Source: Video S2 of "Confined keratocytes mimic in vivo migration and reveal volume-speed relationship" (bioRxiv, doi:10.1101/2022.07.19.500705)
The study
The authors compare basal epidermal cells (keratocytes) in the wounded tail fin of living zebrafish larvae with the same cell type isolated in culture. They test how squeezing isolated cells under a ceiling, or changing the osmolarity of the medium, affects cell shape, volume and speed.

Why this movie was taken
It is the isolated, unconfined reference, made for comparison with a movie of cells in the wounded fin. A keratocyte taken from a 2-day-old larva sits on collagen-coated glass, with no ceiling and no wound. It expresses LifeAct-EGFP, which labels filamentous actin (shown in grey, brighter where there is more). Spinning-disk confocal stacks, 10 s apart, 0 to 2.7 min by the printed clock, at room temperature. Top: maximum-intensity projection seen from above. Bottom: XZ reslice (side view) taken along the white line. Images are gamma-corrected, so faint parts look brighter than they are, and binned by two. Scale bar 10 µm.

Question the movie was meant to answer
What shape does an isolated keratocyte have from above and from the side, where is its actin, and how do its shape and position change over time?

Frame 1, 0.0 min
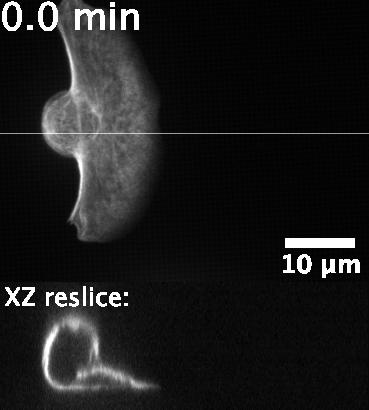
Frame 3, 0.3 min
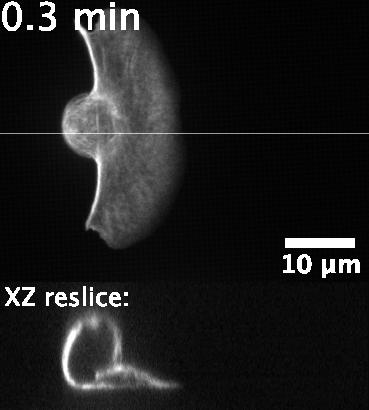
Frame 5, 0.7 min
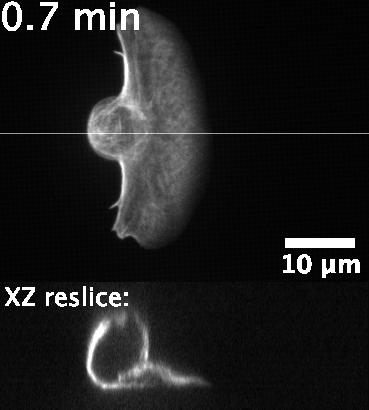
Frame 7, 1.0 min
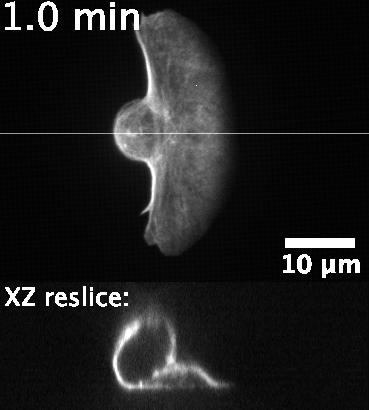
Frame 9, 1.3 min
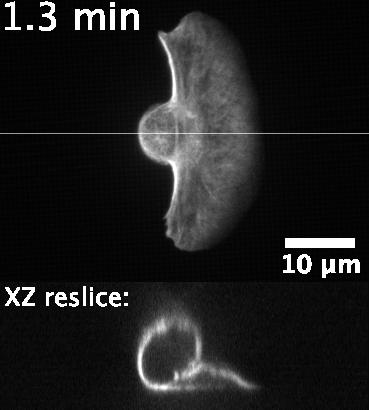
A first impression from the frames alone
Transverse cables travel with the cell but fall back slowly, so they are neither fixed to the glass nor fixed to the body. Seen: the first line goes from about 5.9 to 3.1 µm from the body rear between 0.0 and 1.3 min, about 0.35 µm per 10 s. By my approximate reading of the sheets, the second goes from about 5.7 to 4.9 µm between 1.2 and 2.0 min, nearer 0.15 µm per 10 s. The cell advances about 1.8 µm per 10 s, so both lines move over the glass at roughly 80 to 90% of cell speed. Established: classical stress fibres are anchored at adhesions, and in other fish keratocytes fibres wrap and turn with the body (PMC6050267). Inference: a firmly anchored fibre would stay on the glass, and a body rolling without slip would leave its floor still. These cables look like a loose belt dragged along and replaced from the front, with slip that differs between lines.

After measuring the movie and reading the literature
Actin cables lag slightly beneath a crawling cell
In one crawling fish skin cell, two thin actin cables under the cell body moved forward at about nine tenths of the cell's speed and sank slowly backwards beneath it, which fits the already known slow rolling of this kind of cell body but does not prove it.

A keratocyte crawling on glass carries a round cell body behind a thin fan of actin. The first reader saw thin transverse cables under the body that travel with the cell but lag behind it. I measured this in the moving frame of the cell. Everything here is one cell, and the paper's three other movies cannot test it.

The core is right for both trackable cables, in frames 1-5 and 7-12. The cell advances 1.8 µm per 10 s; the cables advance 1.47 and 1.68 µm over the glass. Against five landmarks the slip is 0.06-0.40 µm per 10 s for the first and 0.13-0.23 for the second, backward every time. Two details fail. The first cable cannot be followed from above to 1.3 min, and the difference in slip between cables is no larger than the spread between landmarks.

The side view adds something. Each cable is a spot 10-12 pixels above the ventral actin, about 1.5 µm if z is drawn to scale, at the free edge of an inclined sheet under the body. It sinks as it falls back, a turn of 3.7 and 5.0 degrees per 10 s in the sense of a forward-rolling wheel.

The test that whole-body rolling needs, forward motion of the roof seen from above, came out mixed: 15 of 32 good tracks forward, 16 backward. The projection mixes roof and floor, so it is weak. In the side view, dorsal outline texture does shift 4 degrees per 10 s in the rolling sense, beyond shuffled frames, also in frames 8-15 when the body hardly drifts across the reslice row, and it reverses with time. Rolling without slip needs 23-24 degrees. I therefore favour a body that rolls slowly while mainly being carried, at about 60%. Rearward flow of the internal sheet alone, or apparent motion by assembly and disassembly, is not excluded. The driving mechanism is untested.

The source paper shows this cell in Fig 1B, with the cable visible but unremarked; its other main figures show no fibres. It proposes rotational tracking for the future.

The behaviour is already published. Okimura and colleagues (PMC6050267) compared ventral stress fibre and cell speeds in 87 keratocytes: in fast cells fibres advance at almost the speed of the rear, with rotation worth about half of cell speed. Their 2025 review describes fibres moving back along the floor and detaching. A lag of this size is thus what partial rolling would give, and needs no loose belt. What is left is cable height at a sheet edge and a lower rolling share, in one cell.

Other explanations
1. Arc-like rearward flow: the internal sheet and its edge cables are drawn back without whole-body rotation (about 25%). For: cables lie at the sheet's edge; top-view dorsal test is mixed. Against: dorsal and front-wall outline also shifts in the rolling sense. 2. The line moves by assembly and disassembly with no moving material (about 10%; needs a photo-mark, cannot be run). 3. Measurement or plane artefact (about 5%): line 1 slip is landmark-dependent, but sign agrees in 5 of 5 references, in top and side views. Fixed to the glass, or carried on a body rolling without slip: excluded for these two lines, since a glass-fixed line would fall back about 12.7 px per frame and these fall back 1-2.5. A belt with line-specific slip: not established.

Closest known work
PMC6050267 (Okimura 2018, opened) is nearest: stress fibres perpendicular to travel wrap the body and rotate like a wheel; ventral fibre and cell speeds were compared in the lab frame in 87 cells (Fig 3E). In fast cells fibres advance at almost the speed of the rear, in slow cells far less; r-omega is about 5 µm/min, half of cell speed. Same: transverse cables advancing near cell speed and falling back in the cell frame. Differs: cichlid, phalloidin, ventral fibres there; one zebrafish larval LifeAct cell here, cables about 1.5 µm above the floor, and an apparently lower rolling share. PMC12582641 (Okimura 2025 review, opened): ventral fibres move posteriorly, thicken and detach; rolling equals half of speed. PMC10449835 (opened by keyword): keratocyte lamellipodium in 3D; no passage on cable rotation found. PMC4714978 (not opened, abstract only): arcs flow centripetally and fuse into ventral stress fibres. Left as possibly new: only the cable height at the sheet edge and the low rolling share, in 1 cell.

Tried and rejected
Following line 1 to frame 9 (ridge lost after frame 5). A third falling band, frames 13-17, slip 0.34-0.64 µm/10 s: broad, curved, coincides with the body's front rim and a shape change, so not counted. Forward dorsal motion in top view: blob tracker failed; template tracks mixed, 15 forward and 16 backward of 32. Lamellipodium texture as a glass-fixed control: median -10.75 px/frame, near the expected -12.7, but correlations only 0.25-0.63 and some steps wrong. Floor-arc rotation: 8-12 degrees/frame at lag one but unstable at two-frame lag. Sheet-arc rotation: 5-10 degrees by pooling, scattered by frame pair. Front-wall pairs are zero in several frames. Dorsal arc-edge threshold: jumps, not usable.

